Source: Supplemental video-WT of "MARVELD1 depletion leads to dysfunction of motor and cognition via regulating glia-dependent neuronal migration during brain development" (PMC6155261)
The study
The authors compare wild-type mice with mice lacking MARVELD1, in the whole body or in selected brain cell types, and ask what the gene does in the developing cortex and cerebellum. One assay uses small pieces of cerebellum (microexplants) from 5-day-old mice, cultured on poly-lysine-coated coverslips; neuronal cells around the pieces are filmed.

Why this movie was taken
It is the wild-type control. Companion movies show knockout explants without and with an inhibitor of the kinase FAK. Explants were cultured for 30 h before imaging. The view is a single panel that looks like transmitted light; no fluorescent marker is mentioned for the filming, so colours appear to report no label. The paper gives 20 min between pictures for its time-lapse series; whether each of the 130 movie frames is 20 min apart is not stated. There is no printed clock or scale bar.

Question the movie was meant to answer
How do neuronal cells around a wild-type cerebellar explant behave over time, including whether, how far and in what direction they move?

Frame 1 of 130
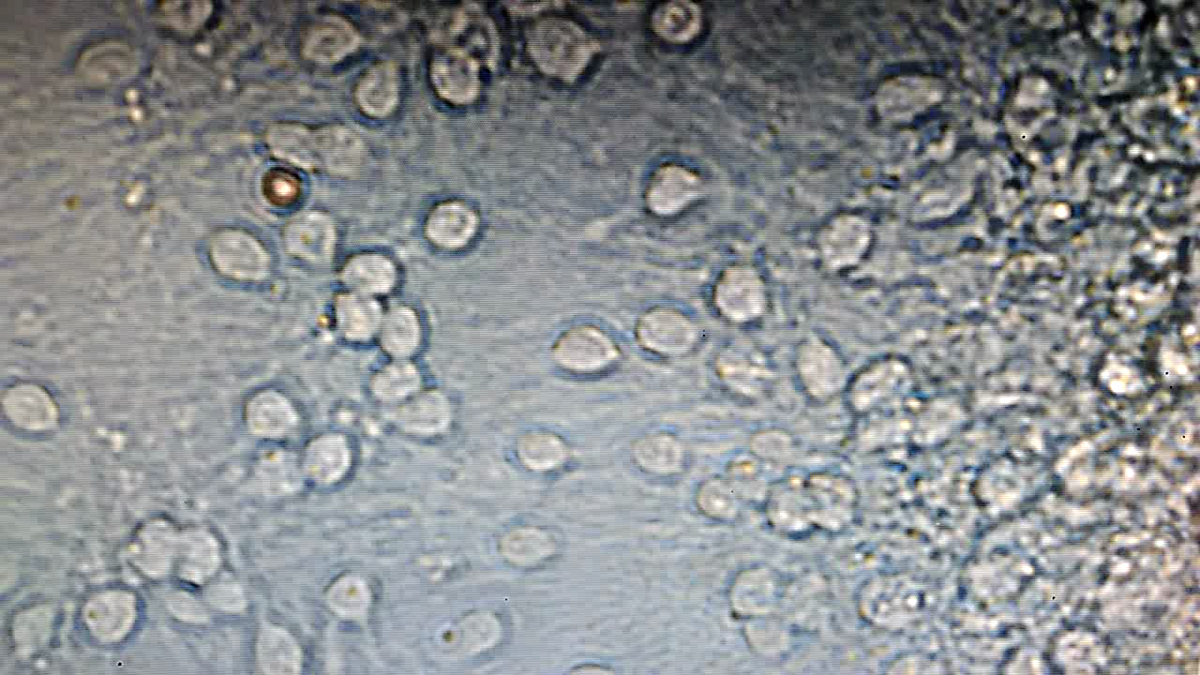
A piece of five-day-old cerebellum is shedding young neurons onto the poly-lysine coverslip; most are probably granule neurons, the most abundant neuron at this age, though nothing labels them here. In such explants, granule cells first extend neurites outward, and their somata then leave and travel along this fibre bed. They move in steps: the leading process explores and adheres, the centrosome moves ahead of the nucleus, and microtubule motors and actomyosin bring the nucleus and soma forward while rear adhesions release. In the intact cerebellum, related movements carry granule cells from the external layer to the inner one. FAK helps regulate adhesion turnover, so this wild-type control gives the baseline against which loss of MARVELD1 and FAK inhibition can be judged.

After 30 h in culture, outgrowth is well established. The explant margin is a crowded mass of overlapping cells, and beyond it lie separate somata, on a faintly striated mat, probably neurites, running mostly away from the tissue. Several somata are oval or taper to a point along that axis, as polarised migrating neurons do; others are round or in small clusters, perhaps pausing or adhering to one another. One small, dense, refractile body is probably a dying cell or debris. A single frame cannot show which cells are moving, or whether outward or back.

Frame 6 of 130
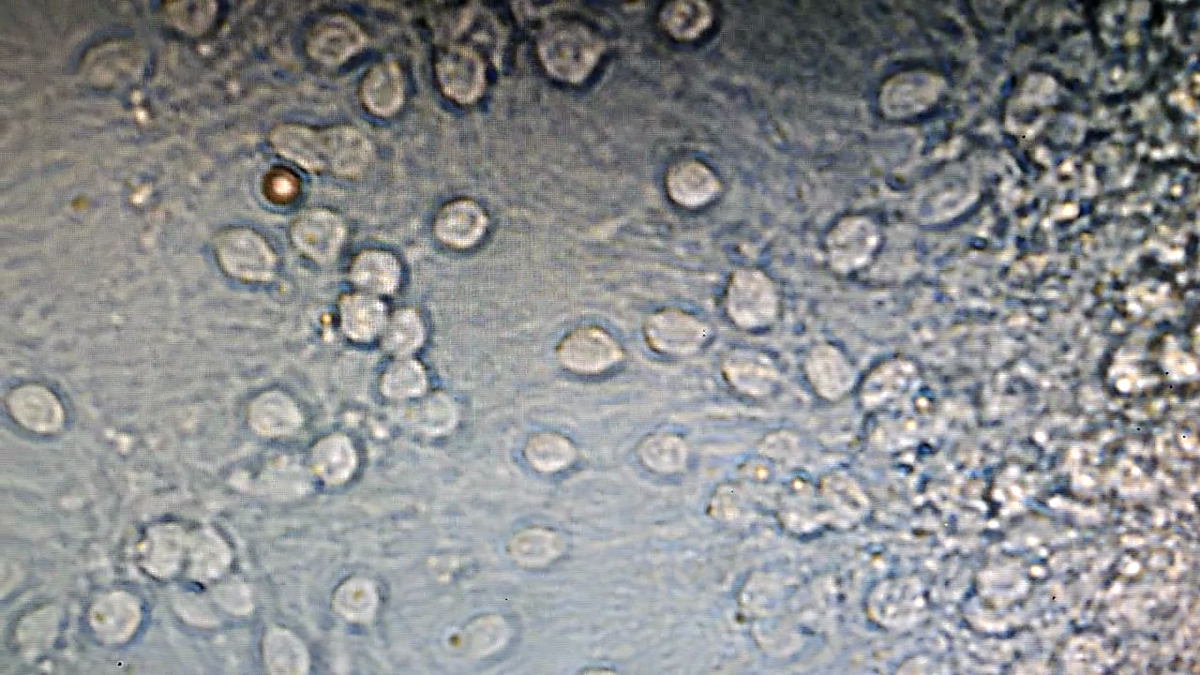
Most of these neurons are holding position, probably keeping their adhesions to the fibre bed and to one another while they pause between steps. Nearly all somata move slightly toward the explant, but debris shifts with them, so this is mainly field drift rather than migration.

One separate soma between the cell cluster and the explant does more. It starts with a taper pointing toward the tissue, then advances that way by roughly a quarter of its diameter relative to its neighbours, mostly between frames 2 and 3, and stays there, rounder and with a shorter point. This fits a short nuclear-somal step into a leading process, followed by a pause; the motors and adhesions behind it are not visible. The step is inward, so outward travel cannot be assumed for every cell here.

Near the margin, another soma loses its pointed end without clearly advancing, perhaps retracting a process. The clustered cells remain in contact, and the texture changes inside the explant could be focus.

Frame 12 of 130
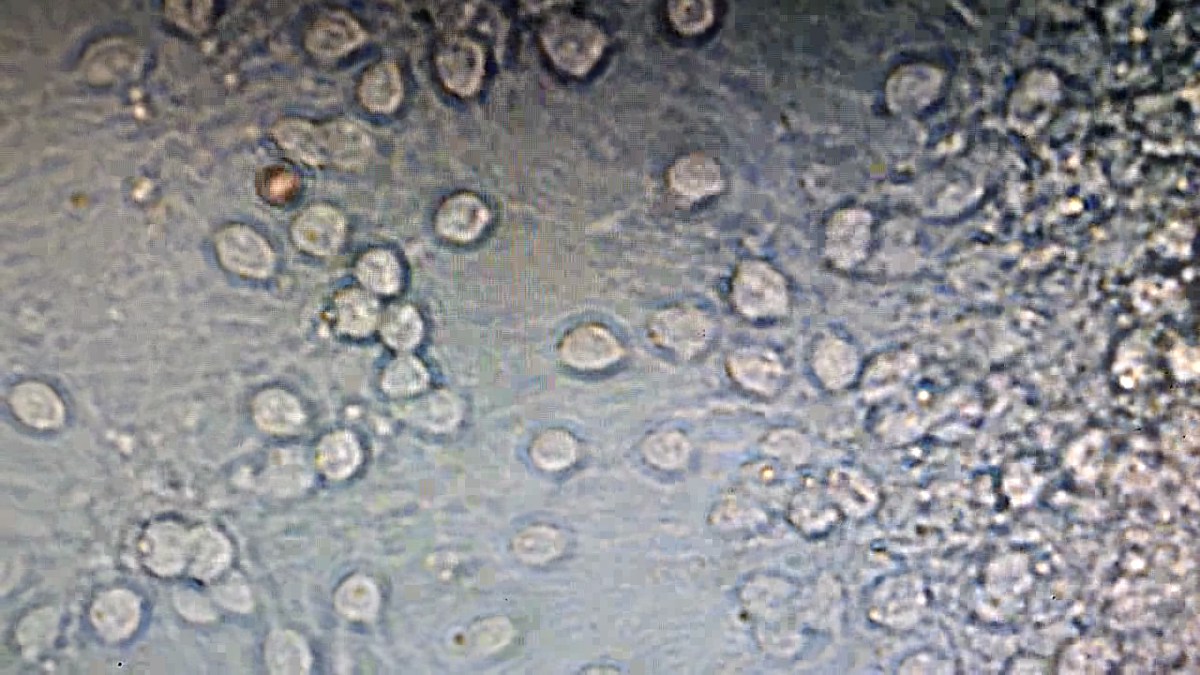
The neurons nearest the explant are still making short, scattered adjustments rather than streaming outward. Two somata just outside the margin advance by less than a quarter of their diameter relative to debris and neighbours, obliquely toward the tissue, which fits small nuclear-somal steps. The cell that stepped inward earlier holds its place and keeps its blunt point, so its pause continues.

Closer to the tissue, a pale, rounded profile gradually appears on the explant side of one soma, mostly over the last three frames. A neighbouring cell has probably spread or moved into contact, or come into focus from beneath. Granule-cell precursors still divide at this age, but no mitotic rounding or cleavage furrow is visible to support division.

Another isolated soma loses its explant-facing taper without travelling far, perhaps by withdrawing a process. The outer cluster stays joined while its members change shape slightly, suggesting that contacts there last longer than these small adjustments.

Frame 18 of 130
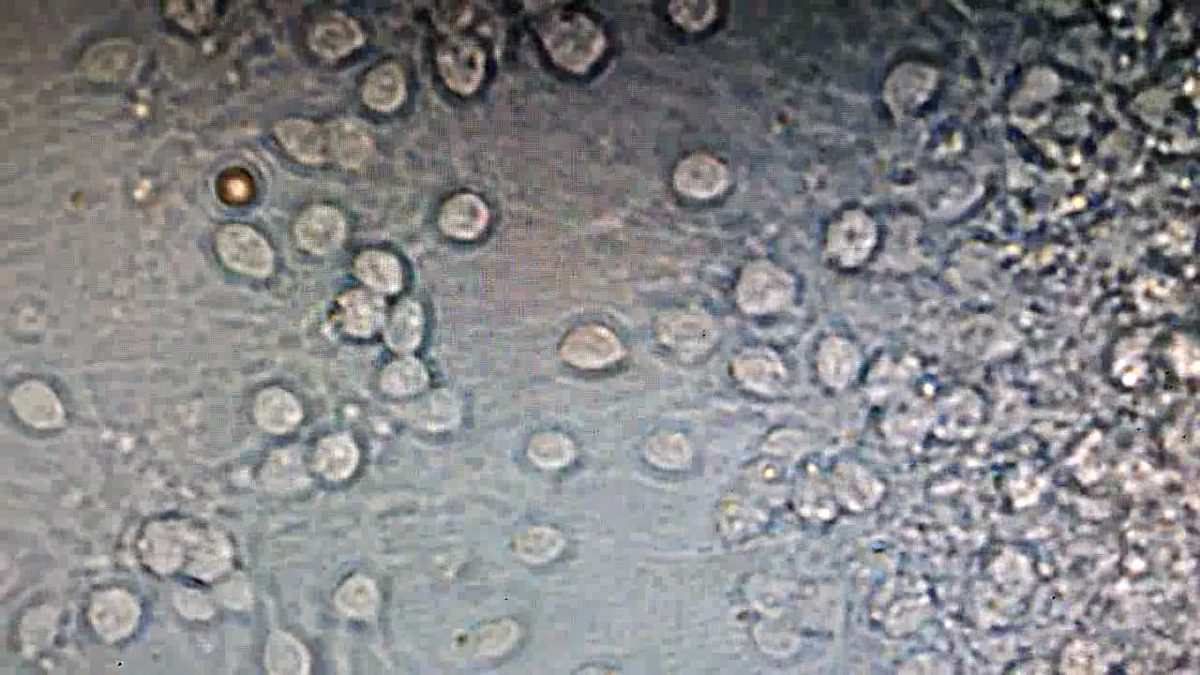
Most of these neurons remain in the stationary phase of their stop-and-go cycle, changing shape more than place. Near the margin, the soma paired with a pale profile rounds up by about frame 15 and gains a distinct dark border on the side facing it, and a small dark spot appears inside it by frame 18. The pale profile dims and takes on a flat, squarish outline but stays beside it. The two have probably loosened their contact while the neighbour spread flat; focus and heavy image compression in these frames could contribute to the dimming. Since no second rounded cell persists, division looks even less likely.

Another soma just outside the margin blunts its pointed end and rounds, perhaps by withdrawing a process or contracting its cortex, without a clear step. In the outer cluster, one cell narrows to an oval while keeping its contacts.

The dense refractile body makes the largest move, roughly its own diameter away from the explant, leaving its neighbours behind. It shows no visible leading process, so it is probably a loosely attached dead cell or debris carried passively, and should not be counted as neuronal migration.

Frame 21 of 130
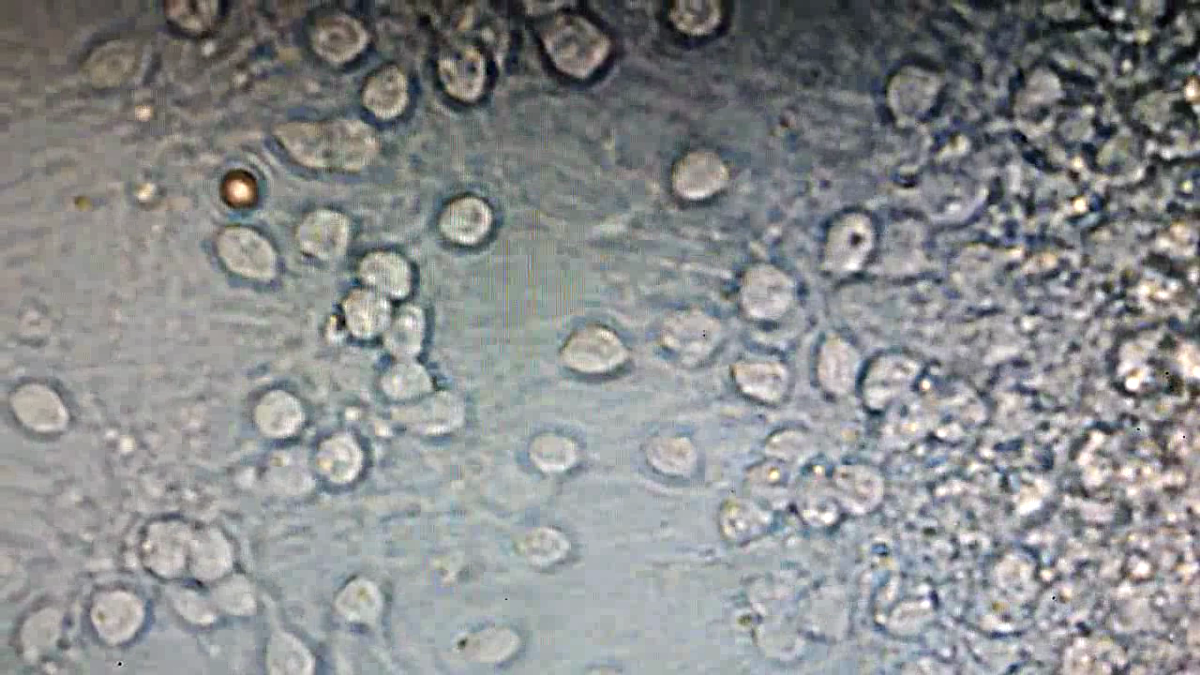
The neurons are still mostly anchored, and what changes is their shape and contacts rather than their position. Once the small shared drift is discounted, no separate soma makes a clear step, and the refractile body has stopped too, as expected of a passive particle.

At the explant margin, one soma gains a smooth, rounded border, most clearly by frame 21. It is probably loosening from its crowded neighbours, an early stage of leaving the tissue, but it has not moved out, and a change in height or focus could give the same look because other marginal cells sharpen as well.

The nearby soma that had rounded up becomes oval again, so its rounding was reversible, probably through changing cortical tension or adhesion. A dark spot inside it strengthens by frame 20; this could be a nucleolus, a vacuole or overlying material, and alone does not indicate death or division.

Farther out, two touching somata come to share one elongated outline, probably through closer apposition or overlap.

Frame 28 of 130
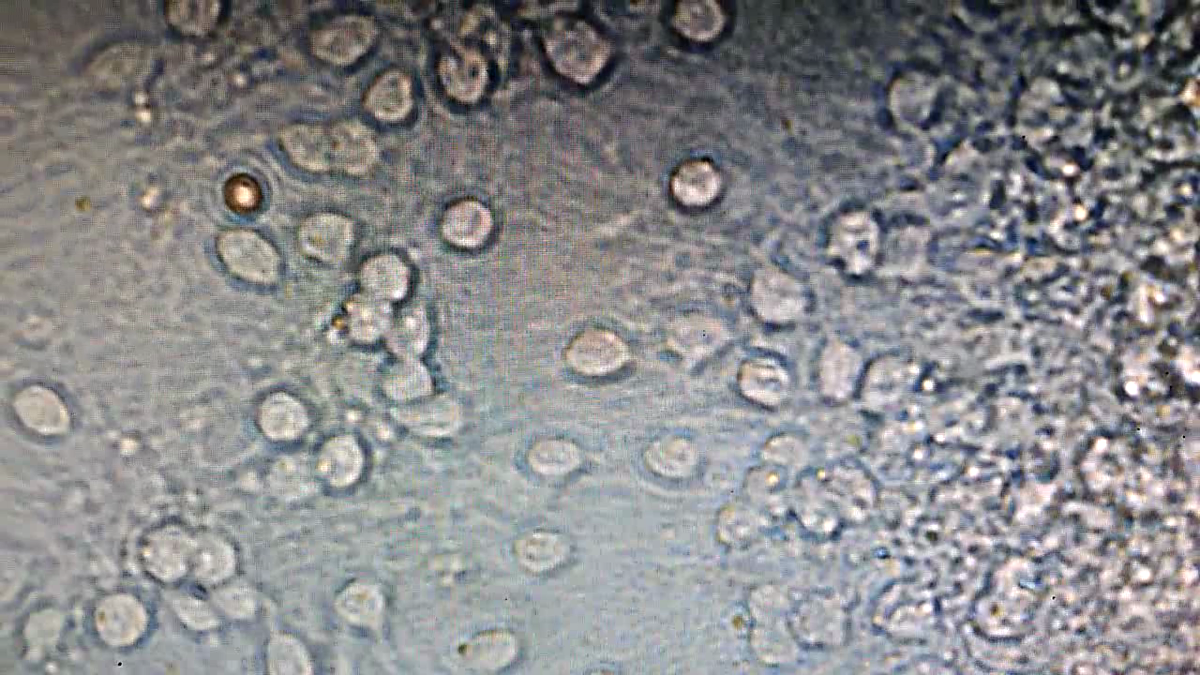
The neurons are still changing shape and contacts more than travelling, and most of the change comes between frames 23 and 25. Texture across the explant and background shading shift at the same time, so a refocus or recording gap may make these changes look more sudden than they were. One soma just outside the margin does edge inward by about a seventh of its diameter relative to steady neighbours, bringing its shift since frame 1 to about a third; it creeps with no obvious leading process.

One isolated soma, briefly pointed at frame 23, rounds up with a sharp border, probably by withdrawing its point as cortical tension rises or adhesion weakens; entry into mitosis is possible but unsupported. A soma nearer the margin instead becomes angular and thin-tipped, as if spreading or extending processes.

The marginal soma with the dark spot becomes lobed and mottled. Surface blebbing, perhaps early degeneration, or overlying material could explain this. The smooth-bordered cell I thought was loosening from the explant loses that outline without emerging, so focus or overlap now seems likelier. Farther out, the touching pair again shows two distinct somata: they had not merged.

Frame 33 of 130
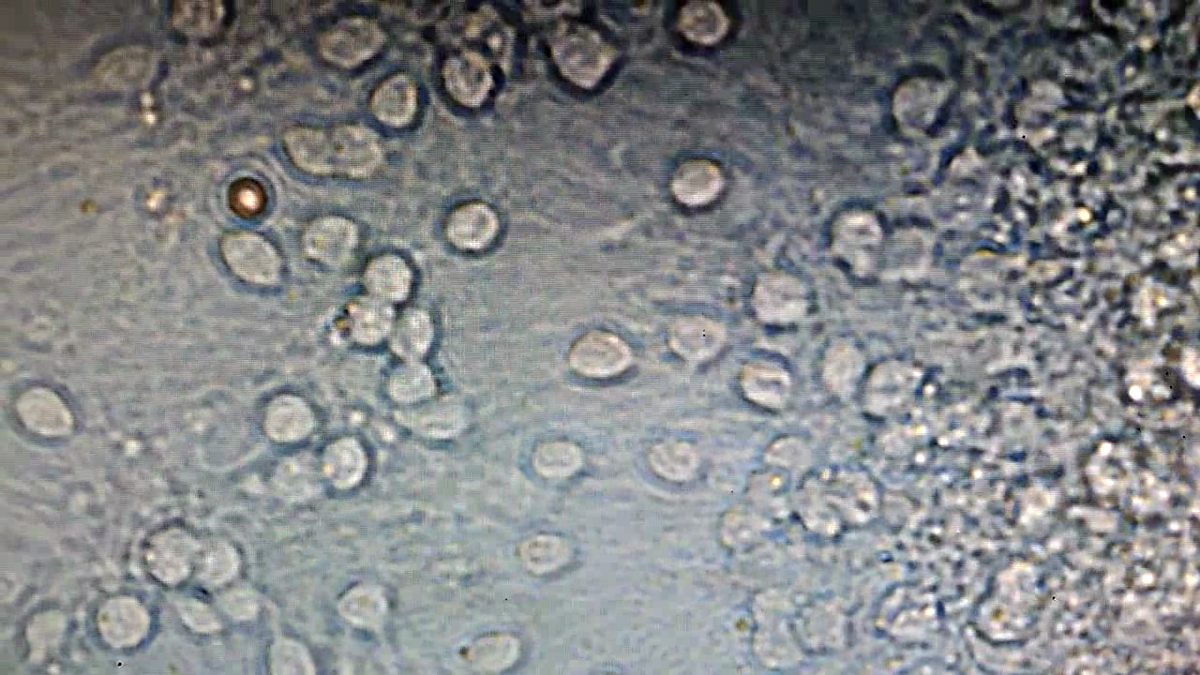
The neurons cannot be read as pausing through most of this stretch: frames 28 to 32 look like one recorded picture held on display, and the change arrives at frame 33. Across that jump most somata keep their place on the fibre bed apart from the small shared drift toward the explant. No cell makes a clear step, so the movement seen so far is sparse and slight.

Shape changes prove reversible. The isolated soma that had rounded up relaxes to an oval by frame 33 without any furrow or second cell, making mitosis unlikely and a temporary change in cortical tension or adhesion more plausible. The angular soma nearer the margin becomes more compact, perhaps withdrawing part of its spread edge. The marginal soma with the dark spot becomes smoother and less mottled, which weakens my suggestion of blebbing or degeneration. Explant texture also shifts at frame 33, so focus may contribute.

Farther out, the touching pair again shares one elongated outline, consistent with lasting contact or overlap.

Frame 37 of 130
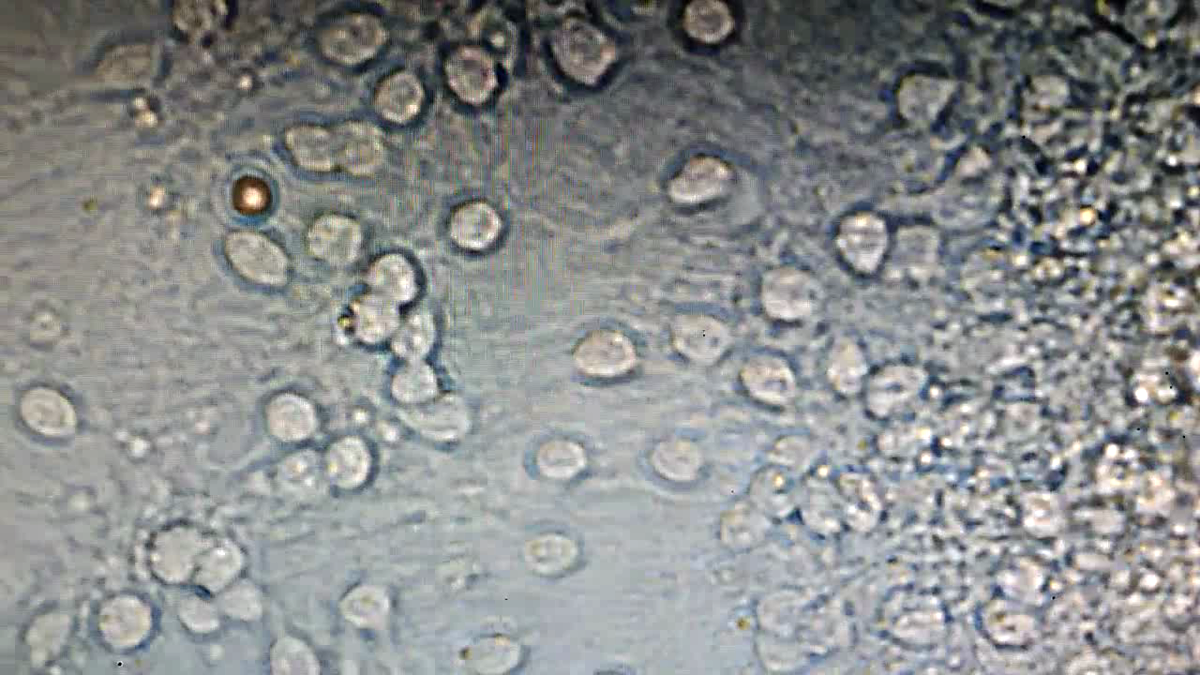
The neurons keep their places on the fibre bed, and once the shared drift is discounted no soma makes a clear step, but one isolated cell is reorganising its edge. This soma, between the outer cluster and the explant margin, changes from a compact oval to a lopsided shape over frames 35 to 37, while a thin, pale skirt appears on its explant-facing side. It has probably spread a flat, actin-driven lamella there, as neurons can when testing for new adhesion; a flat neighbour sliding beneath it or coming into focus could look similar. The nucleus-containing body has not followed, so this does not yet count as migration.

At the margin, the soma with the dark spot becomes a smooth teardrop by frame 35, and the spot is no longer distinct. That further weakens my suggestion of degeneration and fits a living cell regaining polarity, or debris moving off it. Farther out, the touching pair again shows two outlines, so contact persists without merging.

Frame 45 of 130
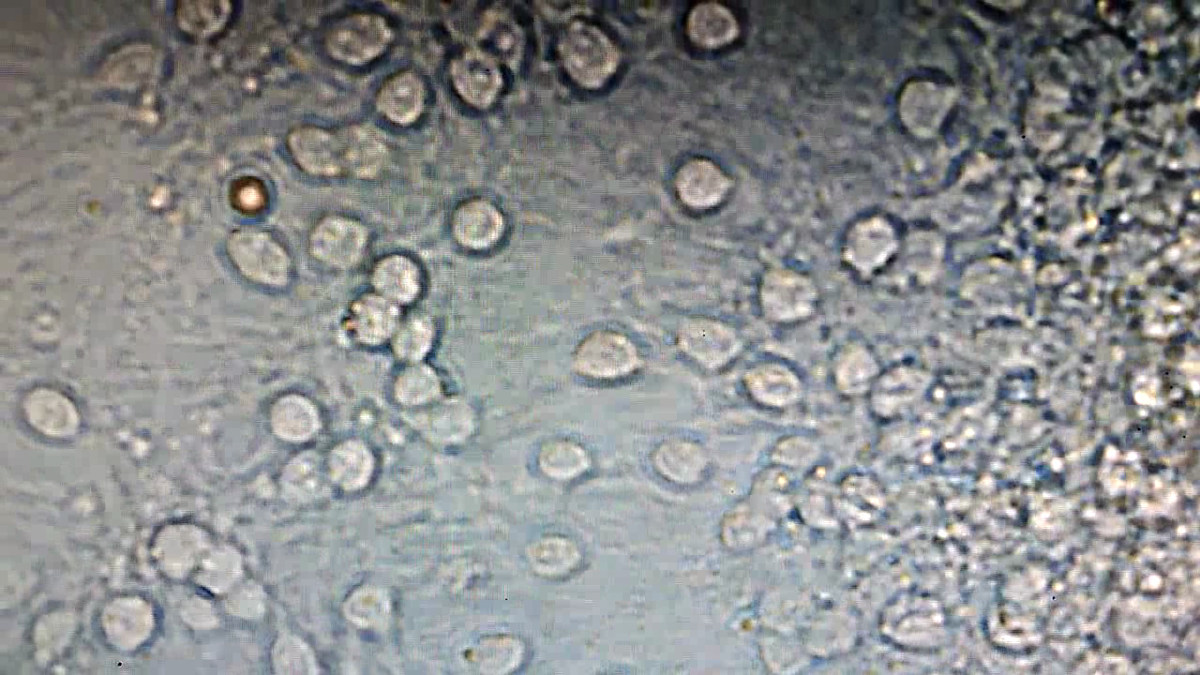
The neurons are still remodelling their edges without travelling. Between frames 42 and 44, the isolated soma with the pale skirt becomes round and loses it, keeping only a short explant-facing point. If the skirt was a lamella, the cell probably withdrew it before the adhesions became strong enough to pull the nucleus forward; a flat neighbour leaving focus remains possible. The soma did not follow it; instead its rear edge now lies almost where it did in frame 1, so most of its early inward step has been lost.

At the margin, the teardrop soma loses its taper and gains a rounder, slightly scalloped border. It has probably contracted its cortex, perhaps with small blebs, so the polarity I inferred was temporary; degeneration is again possible but unproven. A nearby soma also rounds up and shifts a fraction of its diameter toward the tissue, while another, farther out, tapers that way without a clear step.

The outer cluster stays joined as its lowest member becomes more compact. Frames 37 to 42 probably repeat one recorded picture, and explant texture then shifts too, so a recording jump or refocus may exaggerate the suddenness.

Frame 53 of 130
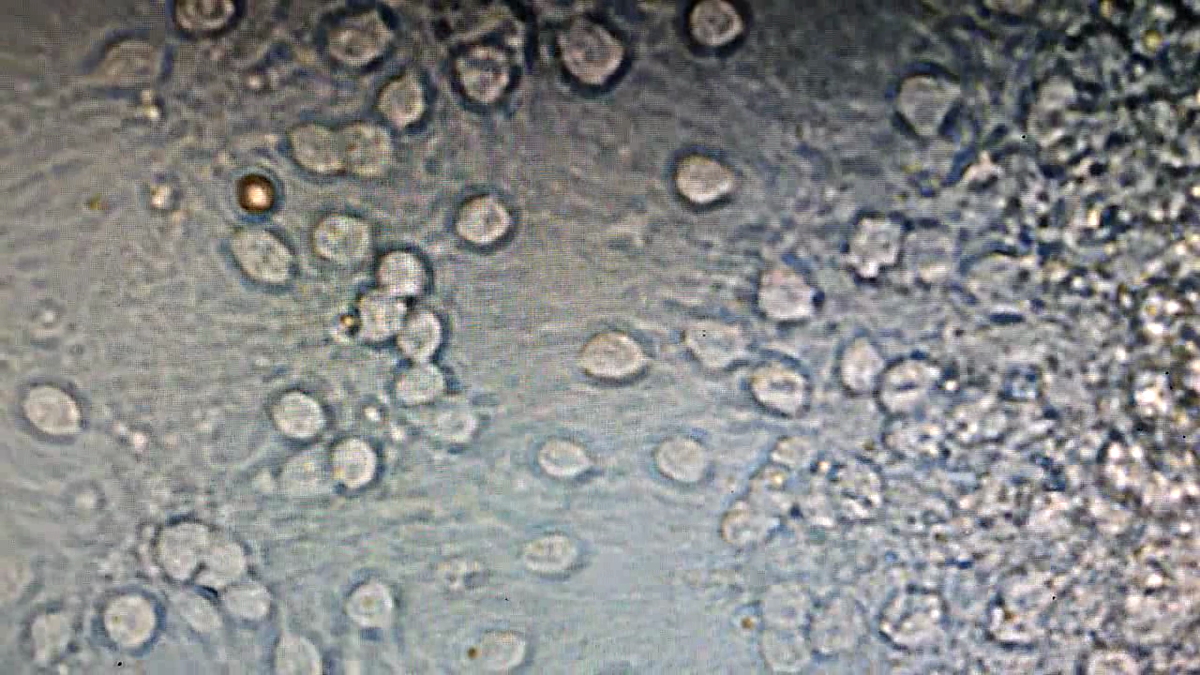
The neurons nearest the explant are changing tension and polarity faster than they are changing place. The marginal soma with the scalloped border becomes progressively knobbier from about frame 48, with several blunt lobes by frame 53. Because this builds over successive frames, it is probably a real surface change: the cortex may be blebbing, or the edge may be pulling in between remaining adhesions. Earlier episodes reversed, so degeneration is not established.

Other cells regain asymmetry. The isolated soma that had withdrawn its pale skirt stretches from round to oval toward the explant, keeping its point there. Nearer the margin, one soma becomes angular and another narrows to a teardrop, both tapering along the margin rather than straight out or in, so their polarity does not share one direction. None of these somata makes a clear step, but the one just outside the margin that had crept inward slips back by about an eighth of its diameter, so that gain was only partly held.

A rounded marginal cell shows a dark central bar. It could be a nuclear fold or condensed chromatin, but without separation into daughters, this is not evidence of division. The outer clusters keep their contacts.

